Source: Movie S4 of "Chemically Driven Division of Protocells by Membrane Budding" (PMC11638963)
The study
The authors work with cell-free protocell models, vesicles made of a succinic-acid-based fatty acid (C10) in MES buffer, and add the carbodiimide EDC as a chemical fuel. EDC turns C10 into an oily anhydride, which water hydrolyses back to C10. They ask how this reaction cycle affects vesicle structure.

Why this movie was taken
It belongs to the experiments with a smaller amount of fuel, probably 65 mM C10 and 10 mM EDC at about pH 4.9; the exact conditions of this file are not stated. Single-panel confocal time-lapse. The green signal is presumably Nile Red, a dye that labels membranes and oil and is brighter in oily phases than in bilayers. The starting preparation contains multilamellar vesicles. The printed clock runs from 0.62 to 33.82 min, presumably counted from EDC addition. Scale bar 50 µm.

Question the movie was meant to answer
How do the number, shape, size and brightness of the fluorescent structures change over time after fuel is added?

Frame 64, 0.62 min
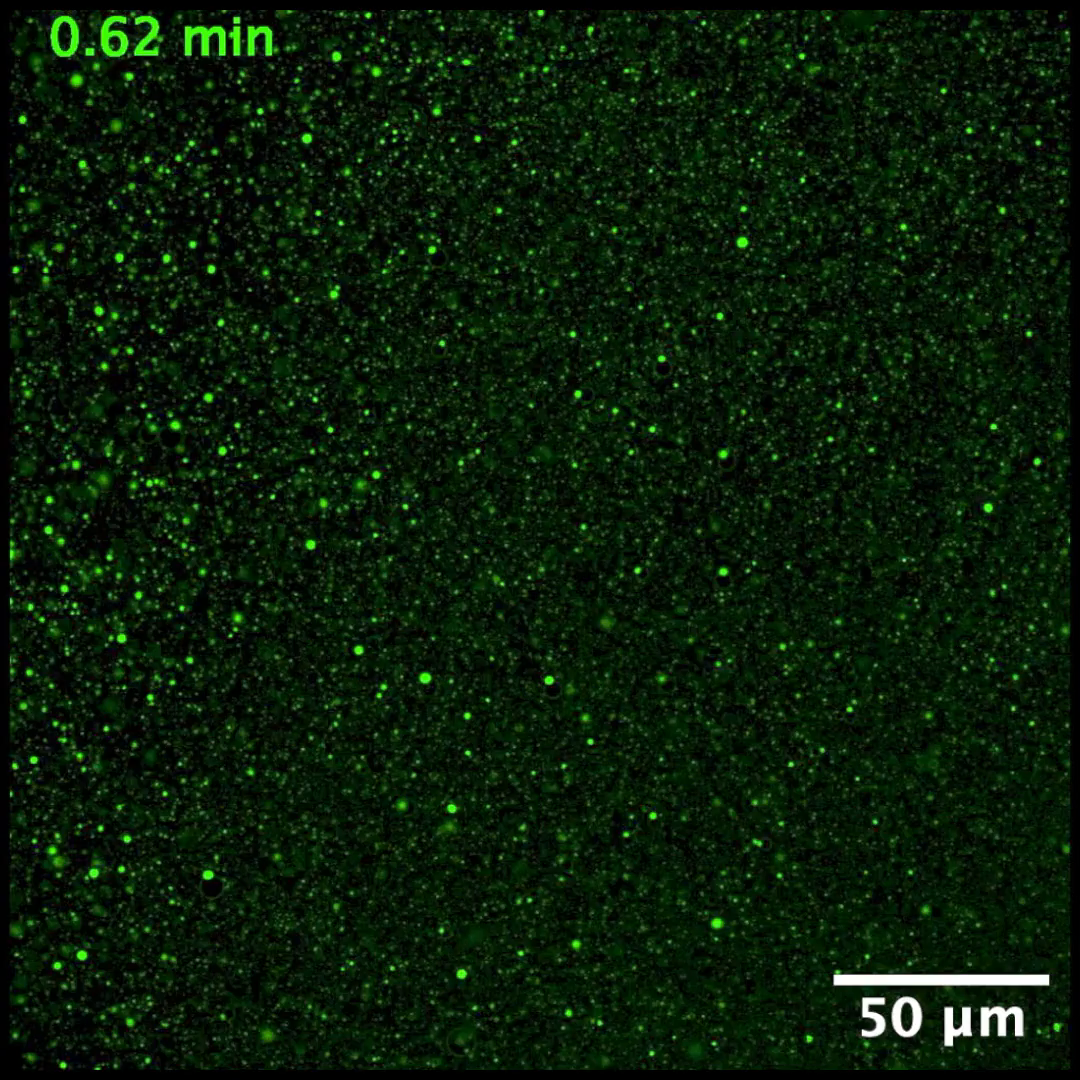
The system is a population of fatty-acid protocells: C10 amphiphiles near their pKa pack into bilayers, because protonated and deprotonated headgroups hydrogen-bond to each other. EDC condenses the succinic acid headgroup into an anhydride, which removes its charge and turns the amphiphile into an oil that cannot hold a bilayer by itself. Hydrolysis restores the acid, so the oil should last only while fuel outpaces water. The experiment asks what a small, temporary load of oil does to membranes that mostly remain C10.

At 0.62 min the suspension is a crowd of dim, micrometre-scale or smaller specks, probably small vesicles, with scattered much brighter, round, filled bodies up to about 2.5 µm across. Nile Red brightness fits anhydride droplets already separating from the membranes, but compact multilamellar vesicles would also look filled and bright, so this frame alone cannot tell them apart. More telling, several bright bodies sit at the edge of a dark disc about 3–5 µm wide with a faint rim. I read these as vesicles with an aqueous lumen that excludes the surrounding specks, each carrying a lens or droplet of oil on its membrane. If so, the fuel has already acted within the first minute, though the absence of a pre-fuel frame leaves that unproven.

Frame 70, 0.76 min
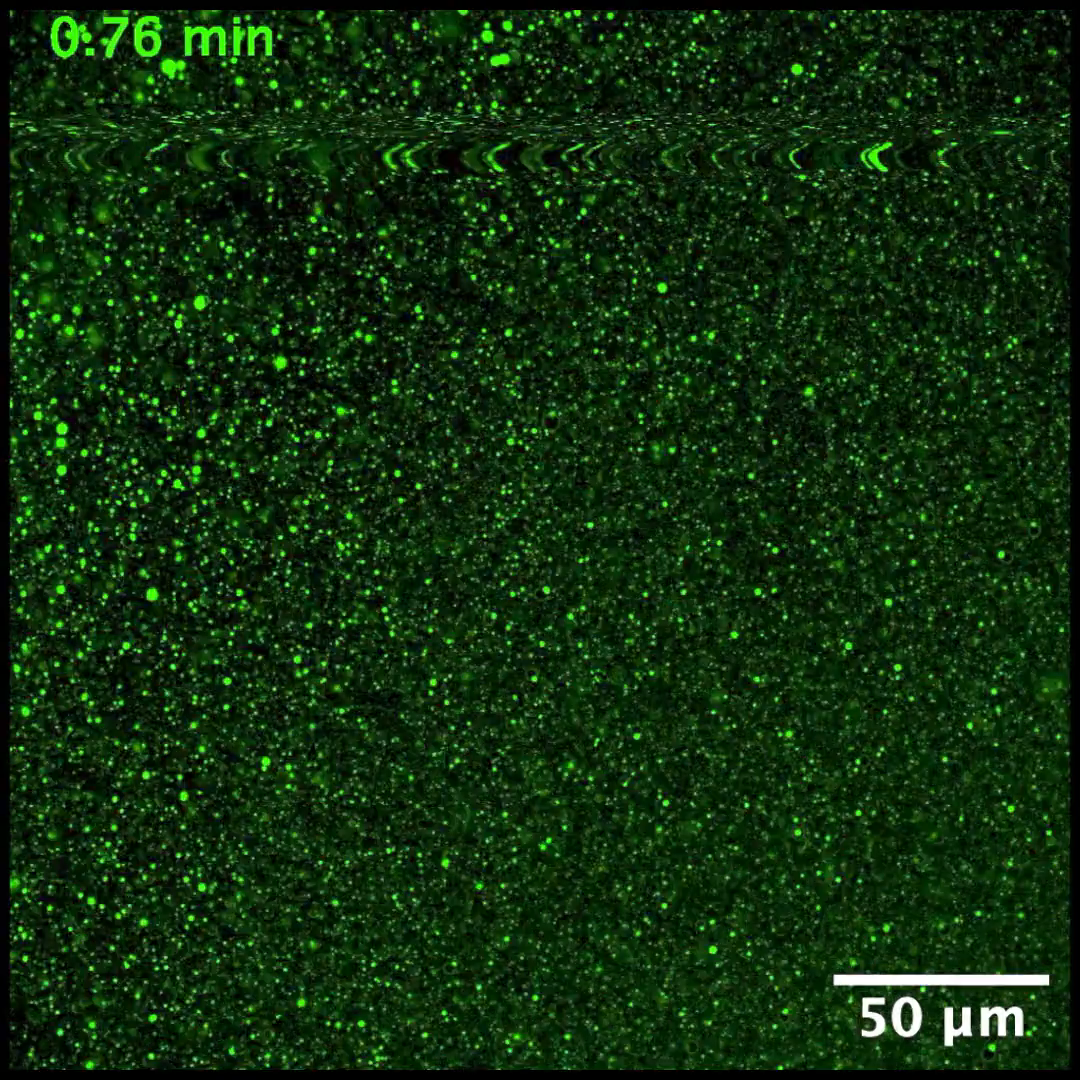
The protocells are being carried bodily by the fluid or a moving stage, and no clear chemical step is visible over these eight seconds. The population first drifts together by about 5 µm. One bright body and its dark, speck-free disc keep the same arrangement as they move, which supports my reading of a droplet physically attached to a lumen-bearing vesicle.

At 0.76 min, bodies of all sizes are smeared into matching chevrons partway through the scan, so the whole sample shifted relative to the optics. Below that band the field holds more bright, filled bodies, a few about 3 µm across and some touching, while dark discs are scarce. Anhydride formation and droplet coalescence could enrich the oil this way, but a jump this abrupt more likely brought a different region or depth into view. The missing discs therefore do not show that vesicles burst, nor do the touching bodies show fusion.

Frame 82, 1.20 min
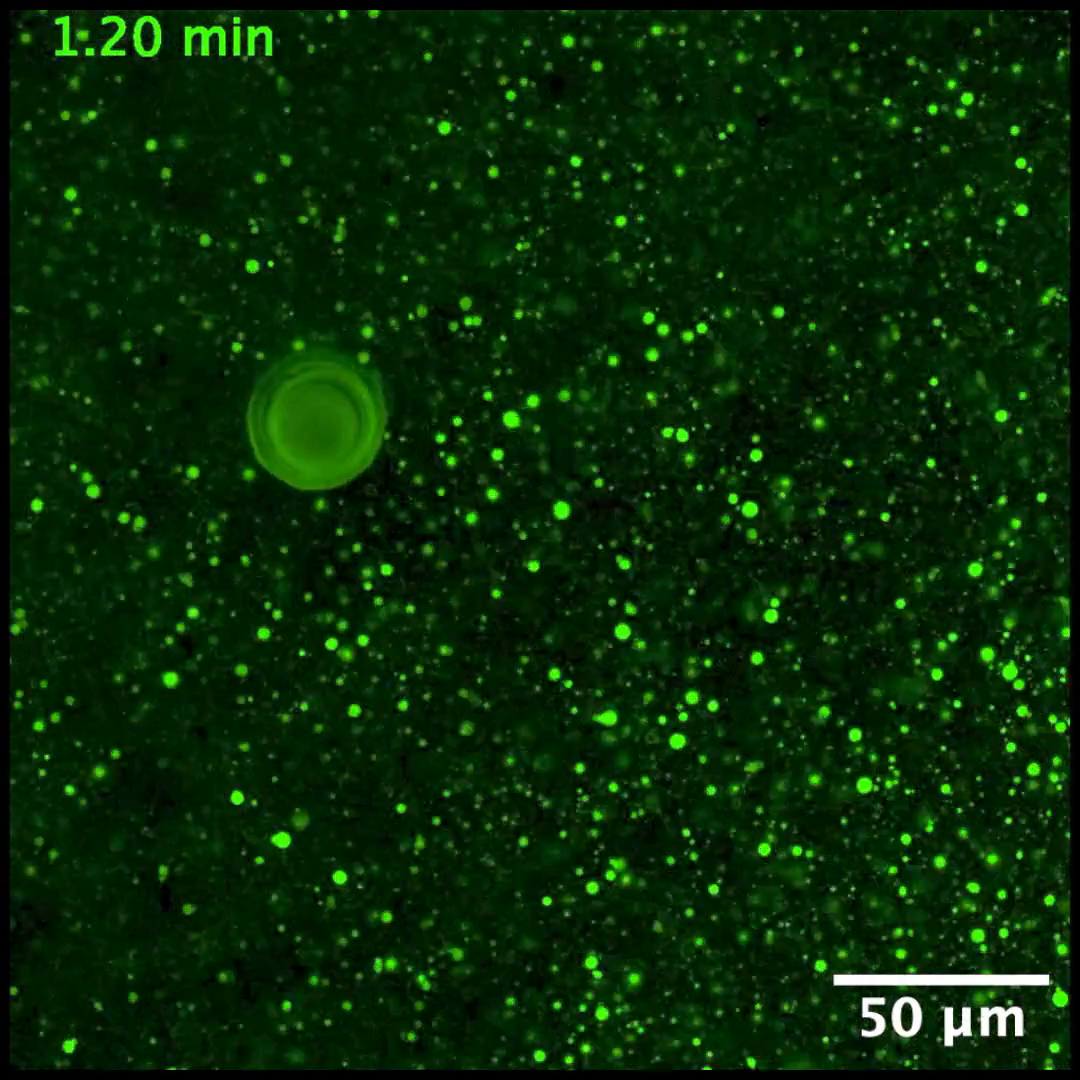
A large multilamellar vesicle, about 32 µm across, is now in view, and its nested membranes survive amid abundant oil-like droplets. The sample streaks past before this vesicle appears, so it came into view rather than assembling here. The fewer fine specks and larger bright bodies, some about 4 µm wide, likewise cannot yet be credited to fusion or coalescence.

The concentric bands are probably stacks of C10 bilayers separated by water. They glow less intensely than the small filled bodies, which favours anhydride oil in the latter, although densely packed small vesicles remain possible.

At 1.08 min, the outermost layer bulges away from the stack at one point; by 1.20 min the outline is nearly round again, with the diameter essentially unchanged. The outer membrane is therefore probably fluid, with spare area that anhydride insertion or shear could have supplied, though slight rotation or a focus change could also hide the bulge. The vesicle and nearby droplets drift a few micrometres together, so this motion is mainly flow.

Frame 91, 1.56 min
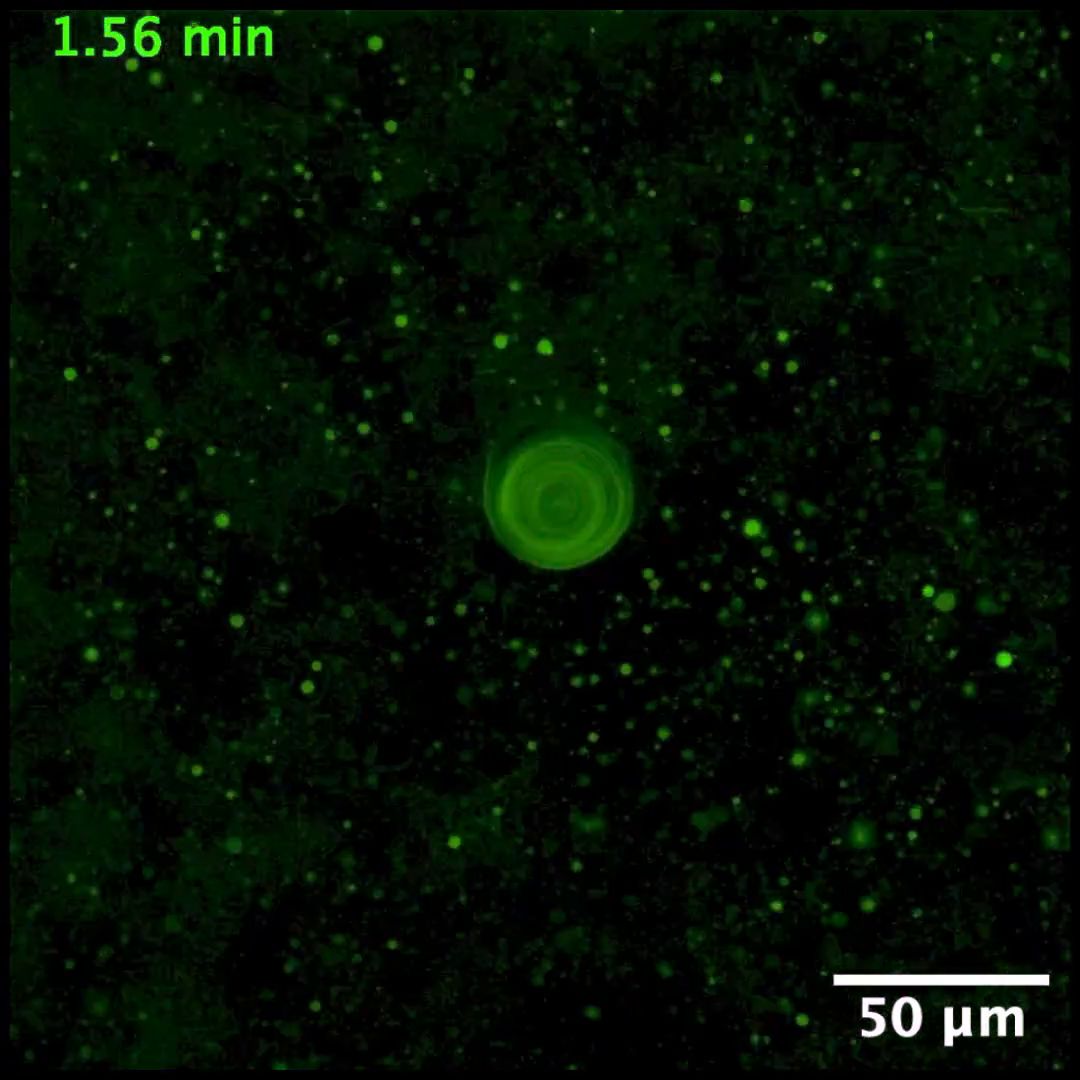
The multilamellar vesicle keeps its stacked architecture with oil-like bodies all around it, so anhydride made so far has not visibly dissolved its membranes. Its core, which looked nearly uniform at 1.20 min, now resolves into more rings around a small central one, probably a nested vesicle. The rings are off-centre, and a thin outer membrane still stands away from the stack on one flank. That suggests bundles of C10 bilayers separated by uneven water gaps, loosely coupled enough to shift against one another.

Its apparent width rises from about 32 to 34–35 µm, but a focal plane nearer its equator would explain that as well as the extra rings, so I do not read swelling or new lamellae. The bright bodies thin out in steps. Nearly a third of them go when the whole field jumps by about 50 µm at 1.44 min, and about two-thirds of the rest are lost by 1.56 min, when the background also fades and the vesicle dims a little. Hydrolysis would be unlikely to act so abruptly; a new region and a changed focal depth or detection are likelier, so this is not yet evidence of oil loss.

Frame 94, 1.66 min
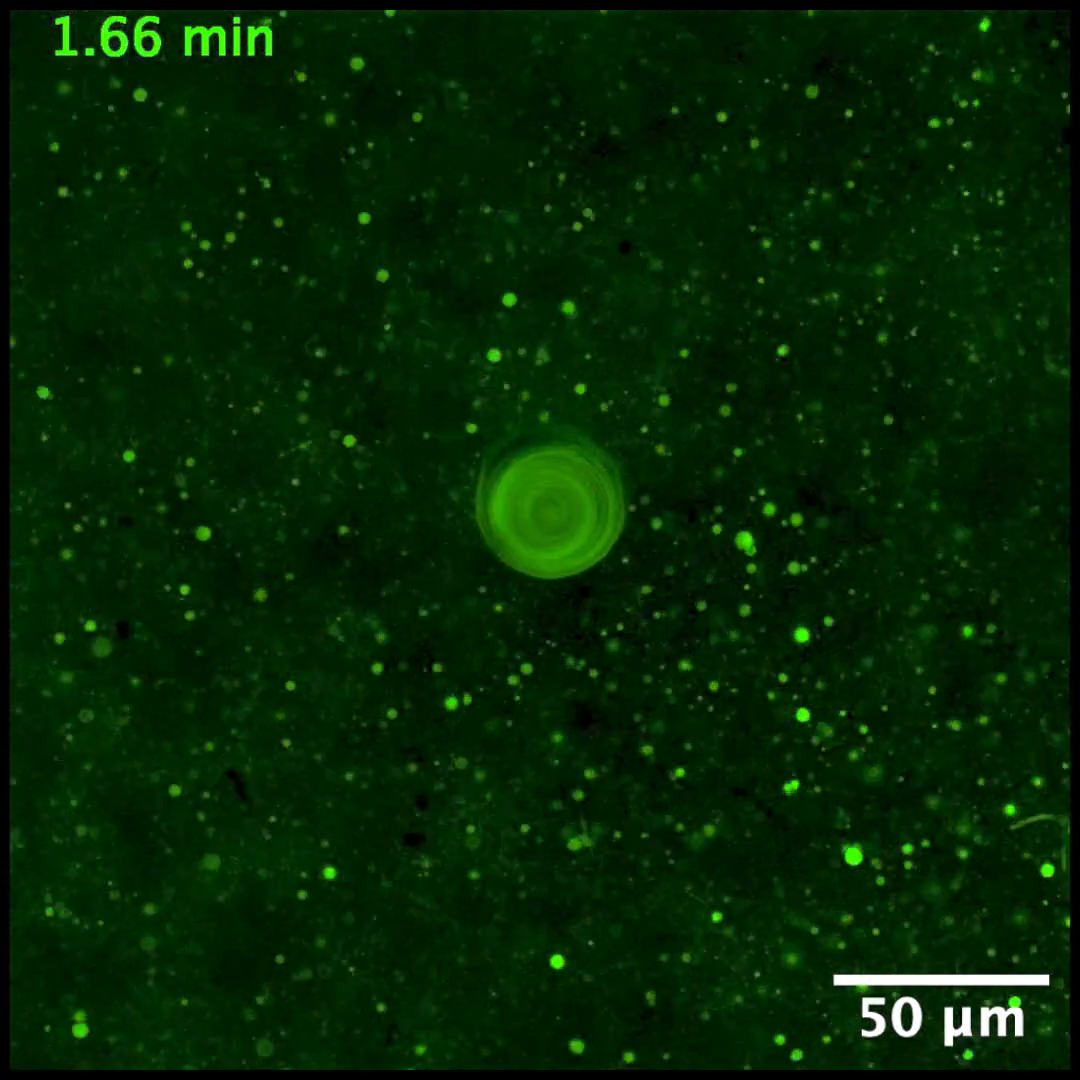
The multilamellar vesicle and its surrounding droplets persist. The diffuse background comes back within about six seconds, and the bright bodies look sharp-edged again, up to roughly 4 µm across. Such a rapid return supports an optical cause for the deepest dimming rather than hydrolysis of anhydride oil; nor does it show a new burst of anhydride production. The bodies return only in part, however, to well under half their number at 1.20 min. The section may now lie deeper or in a poorer region, but some real loss of oil cannot be excluded.

The vesicle stays near 34 µm wide, and its thin outer membrane still stands away from the inner stack. The rings look closer together and the core less distinct, perhaps because the loosely coupled bilayers shifted or the focal plane moved. Several neighbouring droplets drift in the same general direction, some farther than the vesicle, which suggests flow carrying mostly unattached bodies.

One bright droplet touches a smaller companion, but coalescence is not seen. A curved thread about 12 µm long near the field edge is probably a tubular vesicle or membrane strand; its formation was not captured.

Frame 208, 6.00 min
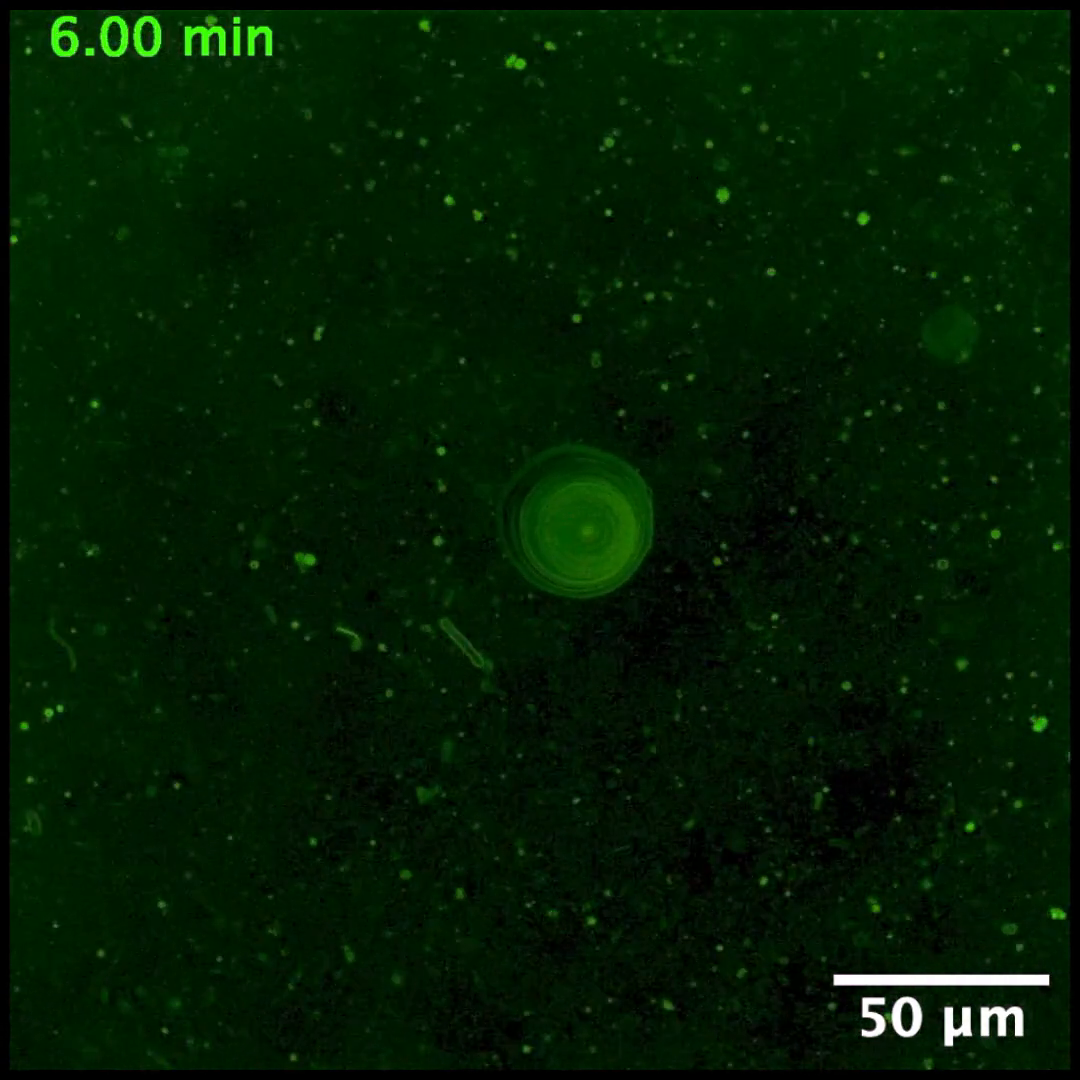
The oil-like population is declining, probably because anhydride hydrolysis now outpaces production as EDC runs down. The bright bodies hold steady between about 1.7 and 2.4 min, then become fewer, dimmer and mostly smaller. By 6.00 min about a third of them remain, mostly under about 3 µm. This decline is gradual and follows no sudden field shift, so it is better evidence of chemistry than the abrupt loss near 1.5 min. The multilamellar vesicle and background also fade, so photobleaching or focal drift probably contributes, and large droplets may have settled, floated or flowed away.

The multilamellar vesicle survives at about 35 µm wide, but its bright inner stack occupies less of that width, and a wider, dimmer zone of outer membranes separates from it on one flank. Water entering between lamellae or lipid redistribution could loosen the stack, though a tilted or shifted section could look similar. A bright spot in its core from 3.80 min may be trapped oil or a compact vesicle.

Near it, a body about 12 µm long with two parallel walls is probably a hollow tubular vesicle; whether it grew or drifted in is unclear.

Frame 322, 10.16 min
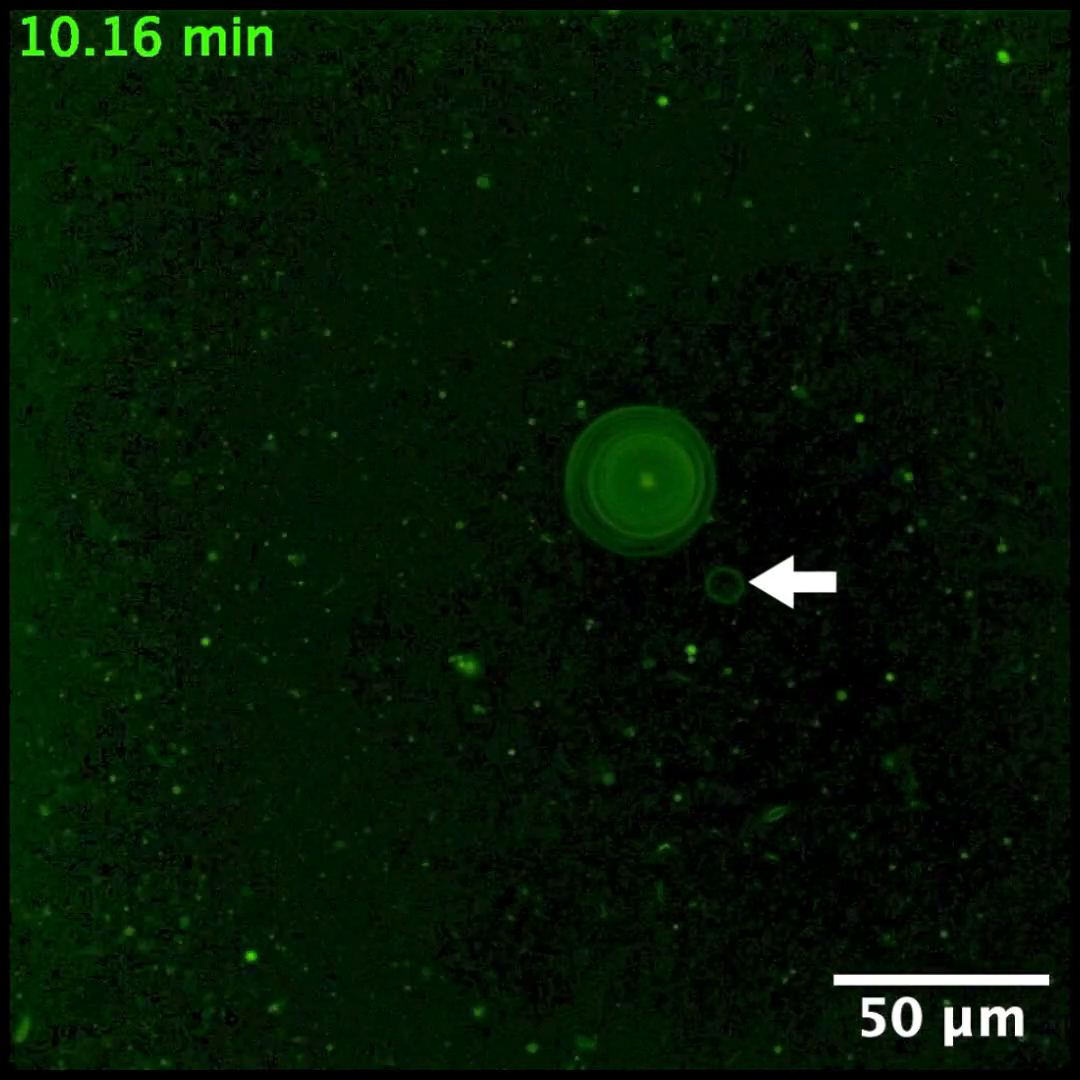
A hollow vesicle holding a compact bright body becomes recognisable beside the multilamellar vesicle, while the oil-like bodies outside thin to roughly half their number at 6.00 min, as expected if hydrolysis is outrunning anhydride production. At 6.58 min the body, about 3 µm wide, sits in a dim halo; by 7.04 min the halo has sharpened into a thin ring around it. The lumen then looks empty for a time, but the body is back inside the ring at about 8.4 and 9.14 min, each time in a different place. It is therefore probably trapped and wandering in and out of focus. An oil droplet turning into a vesicle would have lost its core for good, so no such conversion is shown. The body could be sheltered anhydride or a small compact vesicle.

The ring holds steady at roughly 8–9 µm, so neither growth nor bursting is evident. Its centre moves from about 26 to 30 µm from that of the large vesicle, while the two keep company as they drift. A loose tether or chance closeness would both fit; budding was not seen.

The multilamellar vesicle stays 35 µm wide. Its bulging flank has rounded up and its bright inner stack narrowed to about 25 µm, possibly through membrane relaxation, rotation or focus.

